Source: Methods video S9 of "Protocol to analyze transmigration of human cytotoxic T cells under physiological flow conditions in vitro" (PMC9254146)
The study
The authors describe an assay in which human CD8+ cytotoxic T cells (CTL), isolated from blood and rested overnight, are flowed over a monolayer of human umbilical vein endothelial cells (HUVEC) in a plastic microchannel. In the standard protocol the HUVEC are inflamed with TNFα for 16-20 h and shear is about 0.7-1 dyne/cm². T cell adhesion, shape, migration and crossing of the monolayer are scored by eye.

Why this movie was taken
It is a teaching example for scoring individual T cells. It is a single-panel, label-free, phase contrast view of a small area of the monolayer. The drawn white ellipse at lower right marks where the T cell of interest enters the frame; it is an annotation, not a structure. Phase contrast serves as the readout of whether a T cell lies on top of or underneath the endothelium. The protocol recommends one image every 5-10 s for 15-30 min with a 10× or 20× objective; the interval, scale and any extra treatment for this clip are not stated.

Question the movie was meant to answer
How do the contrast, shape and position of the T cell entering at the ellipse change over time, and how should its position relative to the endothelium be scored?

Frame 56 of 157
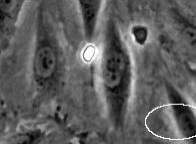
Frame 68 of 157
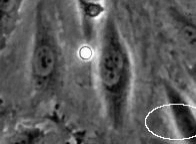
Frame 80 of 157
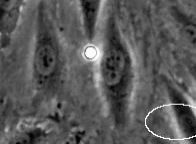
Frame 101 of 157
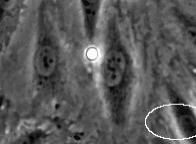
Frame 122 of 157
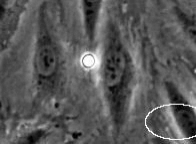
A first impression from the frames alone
The late endothelial opening lies on the earlier path of the T cell of interest. Seen: the T cell runs along this flank at about 54-58. The smooth border there breaks into ridges (about 85-101), then finger-like folds (107-122). A smooth pale patch with a thin dark edge and a knob appears at 129-142 and partly closes by 151-156. By eye, patch and knob lie within about one T cell diameter of the earlier track, and no T cell is there when the patch forms. Established: TNFα-treated HUVEC junctions form transient gaps that lamellipodia can reseal, and leukocyte adhesion can signal to endothelial actomyosin through ICAM-1. Inference: the crawling cell may have left a delayed local weakening (a 'footprint'). Spontaneous remodelling is at least as likely, since other borders also change and this is one event.

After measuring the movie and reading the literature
Gap near T cell path is probably ordinary
A gap-like patch opens in a layer of blood vessel cells beside the path of an earlier T cell, but this is one event, and at least one of four similar patches examined in another movie opened with no T cell seen there first, so nothing shows that the T cell caused it.

In an inflamed vessel lining, endothelial cells pull on each other and their borders open and close. The question was whether a T cell crawling over such a border leaves a delayed weak spot. The decisive tests (gap positions against shuffled tracks, a T cell-free channel, a junction or substrate marker) are missing: the first was tried in mmc1 and failed, and the others cannot be run here.

The event itself is real, but it is one event beside one track. The dark T cell runs up the right flank of the central endothelial cell at frames 51-58. The border there later roughens and folds. At about 128-130 a pale smooth patch appears while its left edge retracts with a dark knob; its width goes from 0-4 px to 8-12 px and falls back to 4-5 px by the end. Nuclei move at most about 3 px and sharpness is steady. Only 91 of the 157 frames are unique images, so the delay is about 42 images; the interval is not stated.

The spatial match is loose. The median distance to the track is about 10 px; 14-19% of the patch lies within a T cell body radius at 135-142, rising to 26-36% as it refills. A fifth of the right side of the frame lies within 10 px of the track, so coincidence is easy.

Two observations weaken the footprint reading. First, a dark peak over a pale arched patch is already sharp at frames 46-51, near the later opening, when the T cell is 42 to 32 px away; it is fading when the cell comes nearest. That it is the same junction is inferred; automatic edge tracking did not confirm it. Second, mmc1 has similar patches. Of 4 hand-picked, 1 opened with no T cell at its site in any earlier frame, 1 opened after a T cell passed, and 2 are unclear. So passage is not always needed in the recorded period, but 4 gaps give no rate, and the unstimulated movie was not opened.

The passages and Figures 1 and 2 of the paper do not discuss gaps here; it uses the clip to show a flat, untransmigrated T cell. The nearest paper opened, PMC12454053, reports transient gaps and lamellipodial resealing in TNF-treated HUVEC. PMC5031128 reviews gap opening by leukocytes during crossing. I found no paper on a delayed gap along an earlier crawling path, but my searches were few.

Conclusion: observation confirmed; footprint not supported and not excluded. Spontaneous junction remodelling is the best account, about 75%. Cause, and whether the patch is bare substrate, remain untested.

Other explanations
T cell footprint (delayed local weakening after crawling): about 10%. For: median gap-track distance about 10 px; gap B in mmc1 opened by frame 52 after dark or bright objects at its site at 16 and 41-46 (T cell visible nearby); the folding follows the passage. Against: the gap is mostly beside the track; 20% of the right side of the frame (x>130) lies within 10 px of the track and 33% within 16 px, so closeness is weak evidence; a smaller opening-like structure came before the closest approach; gap C had no T cell first. The paper scores this cell as not transmigrated, so on its reading the cell crawled above the border; that lowers but does not exclude a footprint.
Thin smooth lamella rather than a true gap: about 10%, a question about what the patch is, separate from its cause. For: phase contrast cannot prove bare substrate. Against: abrupt brightening, retracting dark edge with knob, and the same look as large patches bridged by fibres in mmc1 frame 91.
Pulling linked to the other, rounded T cell left of the central cell: about 3%. It sits on the far side of the nucleus; not tested.
Imaging artefact (drift, focus, splice): under 2%. Nuclei and sharpness are steady and the change is local.
Flow or shear as the trigger: not testable; no flow record. The remaining probability is for causes not considered.

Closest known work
PMC12454053 (opened), the nearest: TNF-treated HUVEC, with flow at 1 dyn/cm2 in the barrier and neutrophil assays; loss of VE-cadherin density gives transient intercellular gaps resealed by junction-associated lamellipodia ('gap/JAIL cycles'); gaps serve as exit points for neutrophils. Same: cell type, cytokine, transient gap that refills. Differs: neutrophils, fluorescent reporters, and gaps precede leukocyte passage. Left as new: only the untested idea that a gap follows earlier T cell crawling.
PMC5031128 (opened): review of leukocyte-triggered gap opening and sealing, including ICAM-1 to MLCK signalling. Differs: gaps during crossing, not minutes after crawling.
PMC8437435 (search opening only): junctional membrane protrusions as neutrophil hotspots; a pre-existing endothelial structure guides the leukocyte.
PMC7815704 (search opening only): review of junction-associated intermittent lamellipodia.
PMC4737874 (search opening only): RhoA-driven pores limit leakage during diapedesis.

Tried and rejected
Texture-based gap detection, main movie: returned only 1-20 px per frame even where the gap is obvious, so it fails its positive control and was not used; brightness was used instead. Same method in mmc1: found the big gaps but flagged 33 objects at frame 7 against 23 at frame 90, so not used for counts.
Automatic T cell mapping in mmc1: about 190-350 objects per frame, because nuclei and halos are included; on that map gap B was 1.4 px, E 14.9 px, C 34.9 px and D 56 px from an earlier object, against field medians of 5-14 px. The comparison with the field is therefore rejected; only absence near C is used, where over-detection makes the test stricter.
Gap D: no bright cell within 20 px, but dark objects at frames 15, 24, 25, 28, 31, which conflicts with the 56 px from a check and may be endothelial knobs; left unclear. Gap E: objects at frames 6, 8, 9; left unclear.
Automatic border tracking locked onto a different, nearly still line: it did not confirm the moving edge, which rests on reading the kymograph by eye.

